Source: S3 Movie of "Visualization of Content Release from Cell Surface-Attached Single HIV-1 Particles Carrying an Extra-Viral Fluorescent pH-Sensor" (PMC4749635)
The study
The authors image single fluorescent HIV-1 pseudoviruses carrying HXB2 Env to ask whether HIV-1 can fuse at neutral pH, at the plasma membrane or in early pH-neutral vesicles. Particles carry two labels and are filmed on living cells or, as here, on glass.

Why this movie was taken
It is a cell-free control. Pseudoviruses were bound in the cold to poly-L-lysine-coated coverslips and imaged at 37°C in Live Cell Imaging Buffer. Red is Gag-imCherry, a marker inside the virus; cleavage during maturation frees mCherry, which can leave if the viral membrane opens. Green is EcpH-ICAM, a pH sensor on the outside of the viral membrane, bright at neutral pH and quenched at about pH 6.3. Single panel, red and green merged, strongly enlarged so pixels are visible. The grey outline is not explained; it probably marks the tracked particle's region. Frames are about 1 min apart; the printed clock runs about 2 h, although the caption says 1 h. Scale bar 2 µm.

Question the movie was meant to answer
With no cell present, do the internal and membrane signals of a particle stay stable over time, and if not, how does each change?

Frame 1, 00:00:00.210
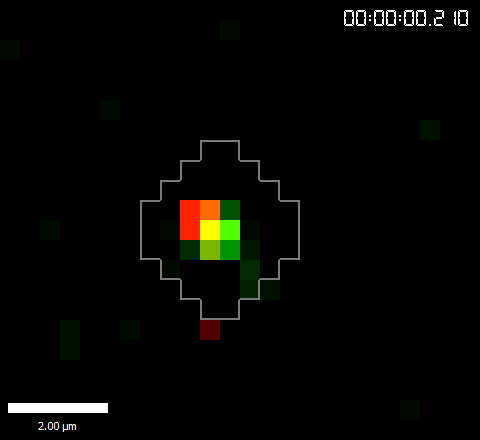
The outlined object is probably a single HIV-1 pseudovirus held on poly-lysine-coated glass. Such a particle, roughly 100-150 nm across, is a lipid envelope studded with HXB2 Env around a Gag-derived interior. During maturation the viral protease cuts Gag and frees mCherry, which an intact envelope should hold in. ICAM anchors EcpH in that envelope with the sensor facing outward, so it reports the pH of the surrounding buffer. On a target cell, CD4 and a coreceptor would trigger Env to fuse the membranes and open a pore through which free mCherry could escape. Here there are no receptors to trigger Env and no endosome to acidify the surroundings. Loss of mCherry with EcpH retained would therefore point to spontaneous envelope leakage, whereas a slow decline of either could be bleaching and joint disappearance could be detachment.

At the start, the particle carries both markers: strong mCherry means its content is at least largely retained, consistent with a closed envelope, and bright EcpH-ICAM fits neutral buffer. The signals overlap but sit about 0.4 µm apart, more than a virion's width. Other virus particles in the same study's recordings on cells show about 0.2 µm of offset in the same direction, so most of it is channel misalignment and it gives little reason to suspect two particles side by side. One frame sets only the baseline, not stability.

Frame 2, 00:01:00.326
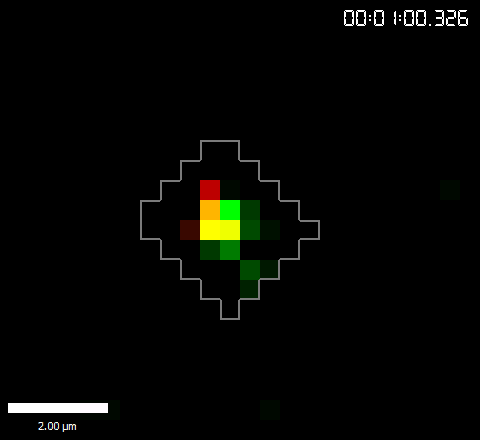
The pseudovirus keeps both its contents and its membrane label through this first minute, so there is no sign that the envelope has opened. Gag-imCherry and EcpH-ICAM remain strong, and the small brightness differences are within what clipped pixels and noise could produce. Bright EcpH still fits a neutral surrounding.

Both signals shift slightly in the same direction, by less than one pixel (about 0.15-0.3 µm). This could be the particle rocking on its poly-lysine attachment, stage drift or localization noise, and it is too small to call detachment. The mCherry-EcpH offset stays at roughly 0.35 µm while both move, as fixed channel misalignment predicts.

A dim EcpH patch persists beside the virus without detectable mCherry, possibly an ICAM-bearing vesicle lacking Gag, though it is near background.

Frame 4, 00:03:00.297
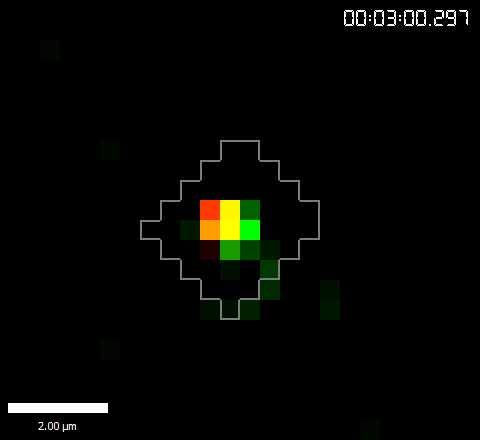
The pseudovirus still holds its contents inside a closed envelope at three minutes at 37°C. Gag-imCherry and EcpH-ICAM stay as strong as before, with differences no larger than flicker and some pixels clipped, so a small loss could be hidden. An opened envelope should release freed mCherry while ICAM stays anchored, and that signature is absent. Steady EcpH also gives no sign of acidification around the virus.

Both markers move together by about 0.15-0.2 µm. The dim EcpH patch shifts the same way by roughly a pixel (0.4 µm), which favours stage drift over rocking on the poly-lysine, though so faint a patch is a weak reference. Its persistence makes an ICAM-bearing vesicle without Gag somewhat more plausible than noise.

The mCherry-EcpH offset stays near 0.35 µm in the same direction, which again fits fixed channel misalignment, although two adjacent particles drifting together would look the same.

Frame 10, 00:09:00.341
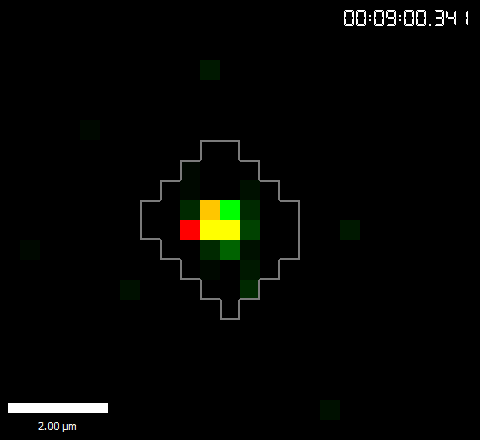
The pseudovirus still holds its mCherry and its EcpH-ICAM envelope label at nine minutes, so nothing indicates that HXB2 Env or warmth alone has opened its membrane. mCherry fluctuates from minute to minute, looking weaker around six minutes and then recovering. Escaped mCherry would dilute into the buffer and not return, so this is flicker rather than leakage, probably noise or focus. Clipping could still hide a small loss. EcpH shows no sustained decline, which fits stable neutral pH and little bleaching so far.

Both markers have moved together by about 0.2 µm, mostly over the last few minutes, and the dim EcpH patch has gone roughly the same way. Stage drift therefore remains likelier than rocking on the poly-lysine. The mCherry-EcpH separation remains about 0.25-0.3 µm, again fitting fixed channel misalignment, though two adjacent particles remain possible.

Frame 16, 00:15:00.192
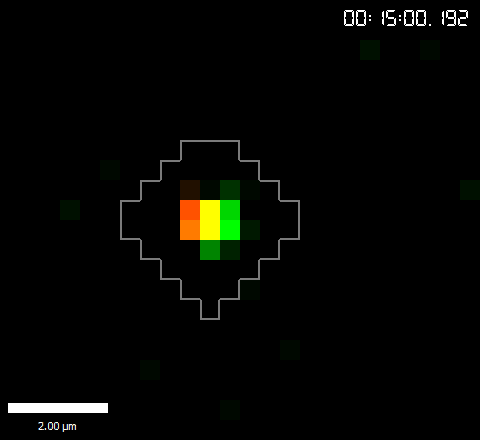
The pseudovirus still has a closed envelope by this test at fifteen minutes: neither its interior nor its membrane label shows sustained loss. Gag-imCherry briefly looks stronger near ten minutes, then settles at its earlier level, again flicker. Leakage of cleaved mCherry would instead leave a lasting drop beside a steady membrane signal. Because its brightest pixels are clipped, a modest loss could be hidden. EcpH-ICAM also holds, so there is no sign of acidification, ICAM loss or marked bleaching.

Both markers moved together by about 0.2 µm, mostly by eleven to twelve minutes, then stayed nearly still, so the particle remains attached. Their separation is still about 0.3 µm, as fixed channel misalignment predicts, though two adjacent particles are not excluded.

The dim EcpH patch is visible until about twelve minutes and then sinks to near background. A small ICAM-bearing vesicle could have bleached, detached or left focus, but its identity is now less certain, and it no longer helps as a drift reference.

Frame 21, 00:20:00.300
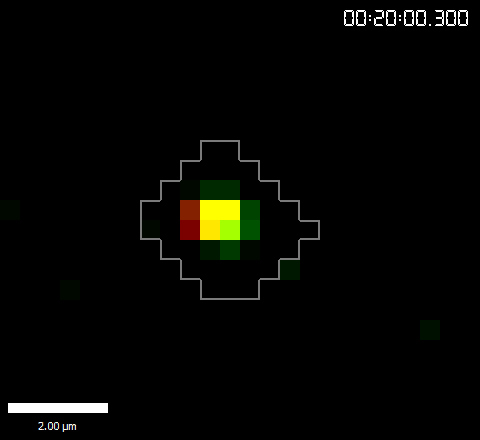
The pseudovirus still retains both its contents and its membrane label at twenty minutes, so its envelope shows no sign of opening without receptors. Gag-imCherry falls at one edge of the spot but appears at the opposite edge, leaving roughly the same total. The mCherry image has therefore moved, whereas leakage would lower the total and leave EcpH-ICAM in place. EcpH remains bright, consistent with neutral buffer, though clipped pixels could hide a modest loss of either marker.

The mCherry shift of roughly 0.2-0.25 µm comes mainly after seventeen minutes, and EcpH follows in the same direction by perhaps 0.15 µm. Stage drift or slight movement on the poly-lysine could cause this, and no reliable neighbour distinguishes them. The separation now looks closer to 0.2 µm than 0.3 µm. That difference is within what clipping and coarse pixels could produce, so it neither overturns fixed channel misalignment nor shows two particles moving independently.

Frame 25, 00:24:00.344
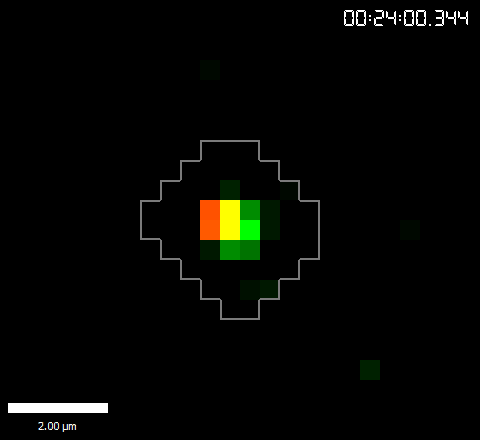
The pseudovirus still keeps its contents and envelope label at twenty-four minutes, with no sign that the membrane has opened without receptors. Gag-imCherry leaves the trailing edge of the spot by twenty-one minutes while its opposite side brightens, then holds the same saturated pixels, which fits movement rather than leakage. Those pixels carry no readable halo, so partial loss of freed mCherry could go unseen. EcpH-ICAM keeps roughly its earlier total, as expected in neutral buffer with little bleaching.

EcpH moves steadily in that same direction by about 0.25 µm over the interval, whereas mCherry appears to step about 0.15 µm and stop. Continuous drift could produce both patterns, because clipping hides small mCherry shifts. The separation is back near 0.3 µm, so the narrower value at twenty minutes was probably a clipping artefact and fixed channel misalignment still fits. Two adjacent particles moving slightly apart remain possible.

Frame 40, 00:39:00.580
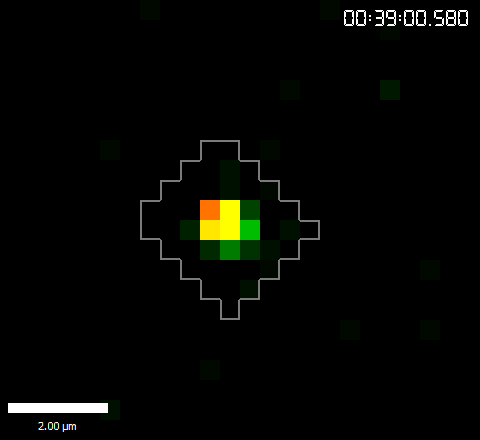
The pseudovirus still retains its contents and its outer label at thirty-nine minutes, so the envelope shows no sustained leakage without CD4 or coreceptor. Gag-imCherry spreads to one side near twenty-six minutes and weakens at the opposite edge by twenty-nine, then regains its earlier pattern by thirty-two. Freed mCherry lost to the buffer would not return, so slight movement or focus is likelier, though clipping could hide a modest loss. EcpH-ICAM keeps a similar total, which argues against acidification, shedding of ICAM or strong bleaching.

From about twenty-nine minutes EcpH shifts gradually toward mCherry by roughly 0.15 µm, narrowing their separation from about 0.3 to 0.2 µm. The mCherry core sits on the same few clipped pixels throughout, so it cannot register so small a movement. The whole particle may therefore have drifted a little, and the narrowing is not evidence of two particles moving independently.

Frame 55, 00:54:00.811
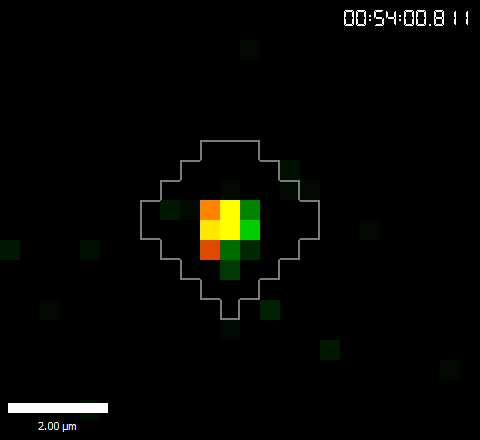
The pseudovirus still holds its mCherry and outward-facing EcpH at fifty-four minutes, so its envelope remains closed by this test. Through an open pore, freed mCherry would probably diffuse out within seconds to minutes and not return. Instead, Gag-imCherry keeps the same saturated centre, while fainter signal appears on different sides from minute to minute. It is widest at fifty-one minutes, then contracts, leaving only one brighter edge at the end. Such reversals fit noise or slight movement, although clipping could still hide partial loss. EcpH-ICAM varies by perhaps a tenth without a downward trend, fitting neutral buffer, little bleaching and ICAM staying anchored in the membrane.

EcpH moves away from mCherry by about 0.1 µm until forty-nine minutes, then largely returns. A roughly fixed channel offset plus localization noise suffices, though two adjacent particles remain possible.

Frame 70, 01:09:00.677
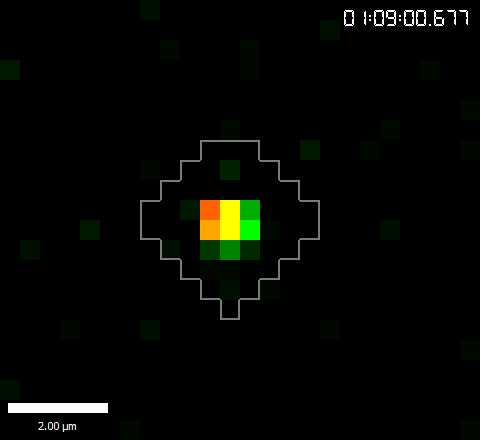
The pseudovirus crosses the one-hour mark at 37°C with its interior and outer labels still in place, so its envelope shows no sign of spontaneous opening without receptors. The weaker edge of the Gag-imCherry signal seen at fifty-four minutes fades, returns near sixty-one and sixty-four minutes and fades again, while the saturated centre stays. That reversal supports flicker or slight movement rather than leakage, although clipping could conceal a small permanent loss.

EcpH-ICAM stays within its usual fluctuation of about a tenth. ICAM therefore remains anchored, the buffer remains near neutral, and an hour of intermittent exposure has bleached the sensor little. Its separation from mCherry is still about 0.25 µm, consistent with fixed channel misalignment.

Retained mCherry need not all be free, because some could still be Gag-bound and would stay even if the envelope opened. When saponin opened similar HIV-1 pseudoviruses carrying Gag-iGFP, 74% lost all their content in one step, 15% lost part and 11% kept it, which tracked incomplete Gag cleavage rather than trapping in the capsid [PMC3739801].

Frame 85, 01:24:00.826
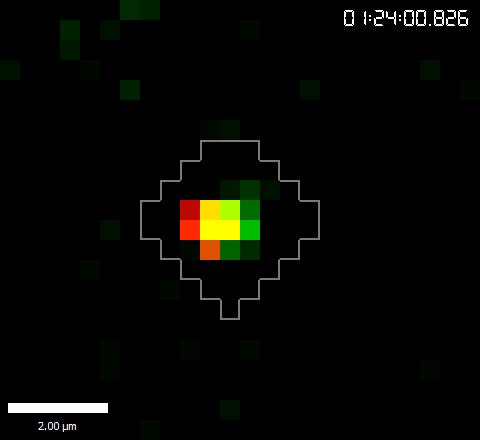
The pseudovirus still retains its interior and membrane labels at eighty-four minutes, so its envelope shows no sign of opening without receptors. Gag-imCherry is now detectable over a wider area, on the side away from EcpH, rather than lost. This signal comes and goes between seventy-two and seventy-nine minutes, then strengthens by the end while the opposite edge dims. mCherry leaking from an opened envelope would disperse into the buffer within a fraction of a second, not pool beside the particle. Slight movement or refocusing is likelier, probably exaggerated by clipping.

EcpH-ICAM stays within about a tenth of its earlier total, consistent with anchored ICAM, neutral buffer and little bleaching. It shifts less than 0.1 µm, whereas mCherry shifts about 0.2 µm, widening their separation from roughly 0.25 to 0.35 µm. That is still within the range seen before, so noise around a fixed channel offset suffices, though two adjacent particles remain possible.

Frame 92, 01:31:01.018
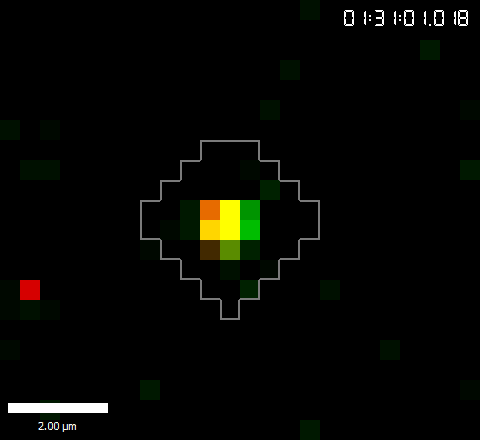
The pseudovirus still holds its contents and membrane label at ninety-one minutes, so receptor-free incubation at 37°C still gives no clear sign of envelope opening. The wider Gag-imCherry signal seen at eighty-four minutes is gone within two minutes, faintly reappears on the same side and fades again. Part of the bright core itself drops out at eighty-five minutes and is back a minute later. A closed particle cannot gain mCherry and then lose it within minutes, and an opened one could not refill, so this is flicker or slight movement, although clipping could hide a small leak. EcpH-ICAM ends only about 5% lower, within its usual fluctuation, fitting anchored ICAM and neutral buffer.

As mCherry shifts back, the separation narrows from about 0.35 to 0.2 µm, so the earlier widening was not a trend.

An mCherry pixel about 4 µm away appears only in this frame, without EcpH. Leaked protein would disperse rather than gather there, and a virion should blur over several pixels, so noise is likeliest.

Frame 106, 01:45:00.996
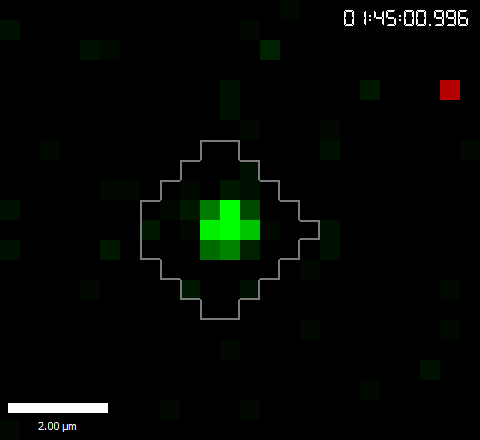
The pseudovirus has probably just opened: it loses all visible Gag-imCherry yet keeps its outer EcpH-ICAM label. mCherry is still strong at 1:43, as bright and wide as at any time before, then absent at 1:44 and again at 1:45, so the loss took at most about a minute after more than 100 minutes without sustained decline. An opened envelope would release freed mCherry this abruptly, whereas bleaching should be gradual. EcpH keeps about its earlier total, so ICAM stays anchored in a membrane remnant at neutral pH. With no receptors or target membrane, fusion cannot explain the loss. Membrane strain on poly-lysine or light damage might, but neither is visible. A small stable pore and outright rupture would look the same at this sampling.

If this is content release, most mCherry had been cleaved and little stayed behind, though the dark display floor could hide a remnant. Detachment of an mCherry particle from a second, ICAM-bearing one beside it remains possible. Stray mCherry-channel pixels elsewhere in both frames argue against a missed exposure, but two frames are a short test of whether the loss is permanent.

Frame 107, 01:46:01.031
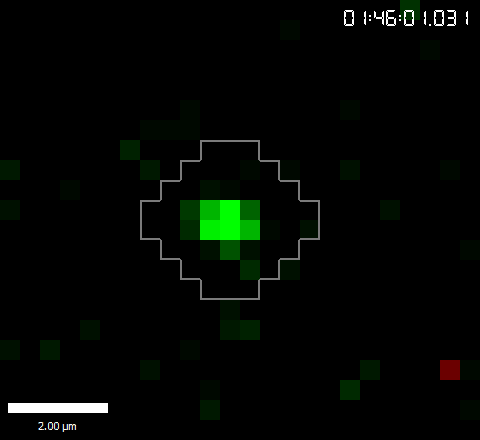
The pseudovirus remains without detectable mCherry for a third consecutive frame, which strengthens the case that its envelope opened and its freed interior protein escaped. Earlier mCherry flicker never removed the bright core, and a focus change should have dimmed EcpH-ICAM too, yet EcpH keeps about the same total and moves less than 0.1 µm. A membrane remnant carrying ICAM therefore probably stays on the glass in neutral buffer.

EcpH faces outward and sees the same buffer whether the envelope is open or closed, so it shows that the membrane persists, not that it is intact. On a cell, full fusion with the plasma membrane should let ICAM spread away, but fusion with a small endosome leaves the viral membrane label as a compact spot [PMC10510587]. Staying compact therefore fits lysis with no membrane to merge into, but on a cell it would not by itself separate lysis from endosomal fusion.

An isolated mCherry-channel pixel now appears somewhere new, so such pixels are probably noise rather than a detached particle. Loss of an adjacent mCherry particle is still not excluded, and three frames are a short test of permanence.

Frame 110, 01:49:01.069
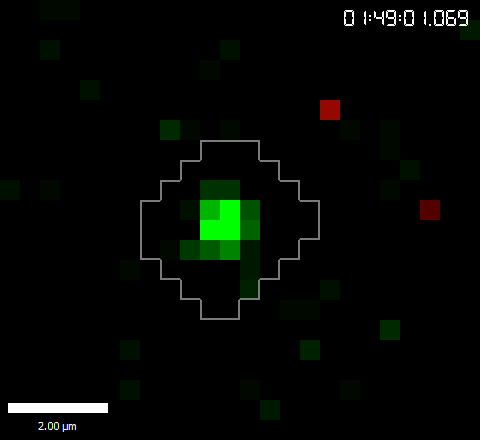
The pseudovirus stays empty of detectable Gag-imCherry for another three minutes, making six consecutive frames since 1:44 without recovery, while its EcpH-ICAM stays in place. Earlier mCherry flicker reversed within a few minutes without removing the core, so lasting content loss through an opened envelope is now better supported. A single faint mCherry pixel near the particle at 1:48 lies about 1.2 µm from the EcpH centre, well beyond the usual offset, and is gone a minute later. It and the other scattered pixels are therefore probably noise rather than refilling.

EcpH keeps its earlier total within the usual tenth and shifts by no more than about 0.1 µm, so an ICAM-bearing membrane probably remains attached in neutral buffer. A stable pore a few nanometres wide could pass mCherry, and one-minute sampling cannot separate that from rupture. Departure of a neighbouring mCherry particle remains possible.

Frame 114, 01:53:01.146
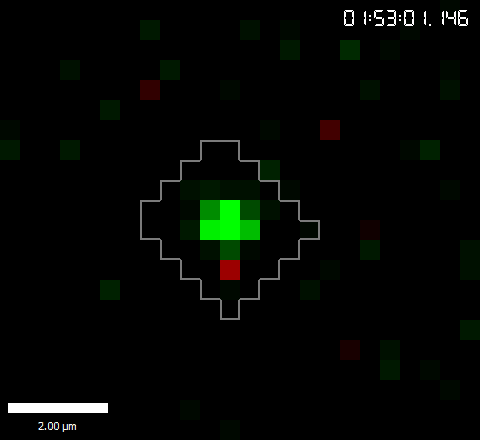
The pseudovirus stays empty of detectable Gag-imCherry while its ICAM-bearing membrane remains on the glass, now about nine minutes after the loss. No mCherry returns at its former place in any frame, so reversible focus flicker becomes still less likely and lasting escape through an opened envelope better supported.

One mCherry pixel at 1:53 lies about 1 µm from the EcpH centre, well beyond the usual 0.3 µm offset. A virion should blur over several pixels, and protein stuck to poly-lysine should persist between frames. This pixel, like the others scattered around, does not blur and is probably noise.

EcpH ends about 15% lower, at the dim end of its usual range but no dimmer than in some frames before the loss, and moves about 0.1 µm. ICAM staying compact argues against the bilayer dispersing, but EcpH cannot show whether the opening persists or has resealed. Detachment of an adjacent mCherry particle still cannot be excluded.

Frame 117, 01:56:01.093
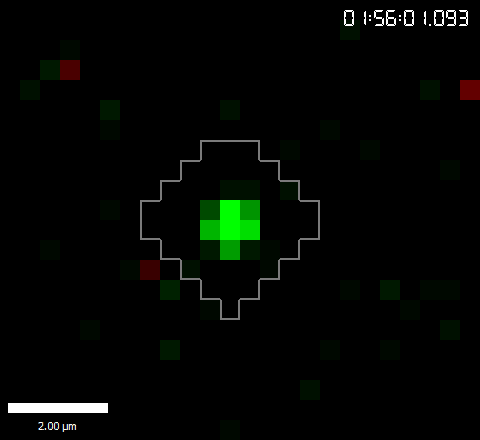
The pseudovirus stays without detectable Gag-imCherry while its ICAM-bearing membrane holds its place, about twelve minutes after the loss, so the state is stable and lasting content release remains the best reading. The mCherry pixel near the particle at 1:53 is gone a minute later. Others at 1:55 and 1:56 lie more than 1 µm from the EcpH centre, each somewhere new, which again fits noise rather than a remaining capsid or stuck protein.

EcpH-ICAM fluctuates by about a tenth, ends no lower than at 1:53 and shifts only about 0.1 µm. ICAM therefore probably stays anchored in a compact membrane at neutral pH, though EcpH still cannot show whether the opening has resealed.

If this was release, a virion can lose its contents with no target membrane, so sudden mCherry loss on a cell would not by itself prove Env-driven fusion. Later work by a group using the same two labels says that rare releases in an earlier study on cells were not blocked by fusion inhibitors and were read as spontaneous virolysis [PMC10510587]. One particle here gives no frequency, and departure of an adjacent mCherry particle remains possible.

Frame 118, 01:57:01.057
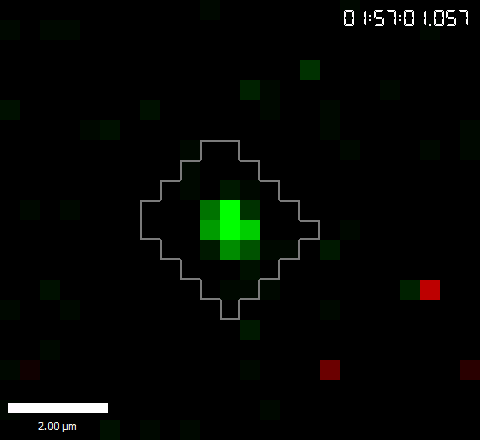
The pseudovirus stays without detectable Gag-imCherry for another minute, about thirteen minutes after the loss, while its ICAM-bearing membrane remains compact on the glass. EcpH-ICAM ends only about 5% lower and moves less than 0.1 µm, both within its usual flicker, so ICAM still appears anchored in neutral buffer. The two markers thus remain uncoupled, as expected if freed mCherry escaped through an opened envelope while the membrane stayed behind.

The brightest stray mCherry pixel lies about 4 µm from the EcpH centre beside a faint EcpH pixel, which might suggest a second virion. Neither was there a minute earlier, the mCherry does not blur over neighbouring pixels, and similar faint EcpH pixels are scattered everywhere, so chance noise is likelier. Nothing here separates a lasting pore from a resealed one, or rules out that an adjacent mCherry particle detached at the original loss.

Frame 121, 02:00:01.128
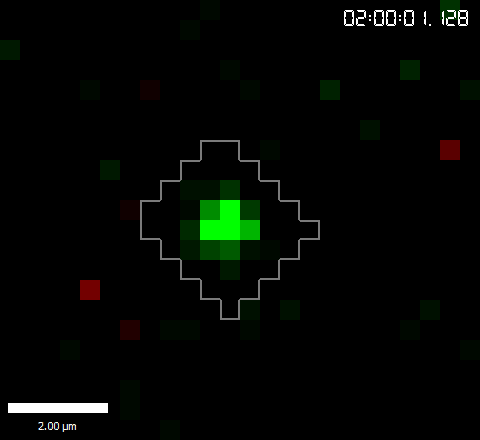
The pseudovirus ends two hours at 37°C as an apparently emptied particle: its ICAM-bearing membrane persists, and Gag-imCherry has not returned in about sixteen minutes. EcpH-ICAM ends about a tenth brighter and moves roughly 0.1 µm, both within its usual flicker, so ICAM still appears anchored in a compact membrane at neutral pH. A faint mCherry pixel at 1:58 lies about 1 µm from the EcpH centre and vanishes a minute later, so it is probably noise rather than remaining capsid.

Without a cell, then, the two signals behave differently: the outer label stays steady throughout, while the interior label holds for over 100 minutes and then disappears between neighbouring frames. Escape of cleaved mCherry through a spontaneous opening fits best. Such an event on a cell would not match full fusion with the plasma membrane, where ICAM should spread away, but it would look much like fusion inside a pH-neutral endosome, where the membrane label stays punctate [PMC10510587] and EcpH stays bright. Resealing, the trigger, and departure of an adjacent mCherry particle remain unresolved, and one particle gives no frequency.

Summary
An HIV-1 pseudovirus encloses Gag-derived contents in a lipid envelope. The viral protease frees mCherry from Gag, and a closed envelope holds it in. ICAM anchors EcpH outside, where it reports buffer pH and the membrane's presence, but not whether it is sealed. On poly-lysine glass there is no CD4 or coreceptor to trigger Env, no membrane to fuse with and no endosome to acidify.

From 0:00 to 1:43 the particle kept both labels. mCherry flickered around a bright core and recovered each time, which fits noise, focus or slight movement rather than leakage, although clipping could hide partial loss. Between 1:43 and 1:44 mCherry vanished, straight from a level as high as any before, while EcpH stayed. mCherry had not returned by 2:00, and EcpH remained compact and roughly as bright as before. The envelope most probably opened spontaneously, by a pore or by rupture, and released the freed protein. Departure of an adjacent mCherry particle from an ICAM-bearing one remains possible. The steady offset between the two labels does not favour that, because particles in the study's recordings on cells are offset in the same direction, as channel misalignment predicts.

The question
Partly answered. EcpH-ICAM stays stable for two hours, mostly within a tenth and at most about 15-20% from its mean (0:00, 0:20, 1:09, 1:49, 2:00), so ICAM remains anchored in neutral buffer with little bleaching. Gag-imCherry is not stable throughout: it shows no sustained loss to 1:43, including the one hour the caption gives, then is gone by 1:44 and stays absent at 1:49 and 2:00. So mCherry loss without EcpH loss can occur with no cell. On a cell it would not alone prove fusion, and it would most resemble fusion inside a pH-neutral endosome, where the membrane label also stays punctate [PMC10510587]. Clipping hides small losses, most of all of mCherry, one-minute sampling hides the kinetics, the cause is unresolved, and one particle gives no frequency.

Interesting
1. The mCherry loss is abrupt after more than 100 minutes. The envelope may fail as a rare, all-or-none event, perhaps from strain on poly-lysine, light damage or the label itself: later work suspects that too much EcpH-ICAM destabilizes the viral membrane, and it lowered the EcpH-ICAM dose [PMC10510587]. I am confident of the abruptness but not of the cause. Filming many particles faster, at several light doses, EcpH-ICAM doses and coatings, would give rates and test these triggers.

2. No mCherry remnant is detectable after the loss. Efficient Gag cleavage is the simplest explanation: saponin-opened pseudoviruses usually lose all their content in one step, with no significant capsid trapping detected [PMC3739801]. Loss of the whole core or of a neighbouring particle would look the same. My confidence is moderate, because the dark display floor hides weak signal. Unclipped raw data, a protease-inhibited control and a capsid label would separate these.

3. A faint EcpH patch without mCherry lies beside the particle, clearest until about twelve minutes and then weakly and intermittently on the same side to the end, including after the loss (1:49). It could be an ICAM-bearing vesicle lacking Gag, or a side lobe of the particle's own blurred image. My confidence is low, since it is near background. Two-colour calibration beads and super-resolution or correlative electron microscopy could test this.

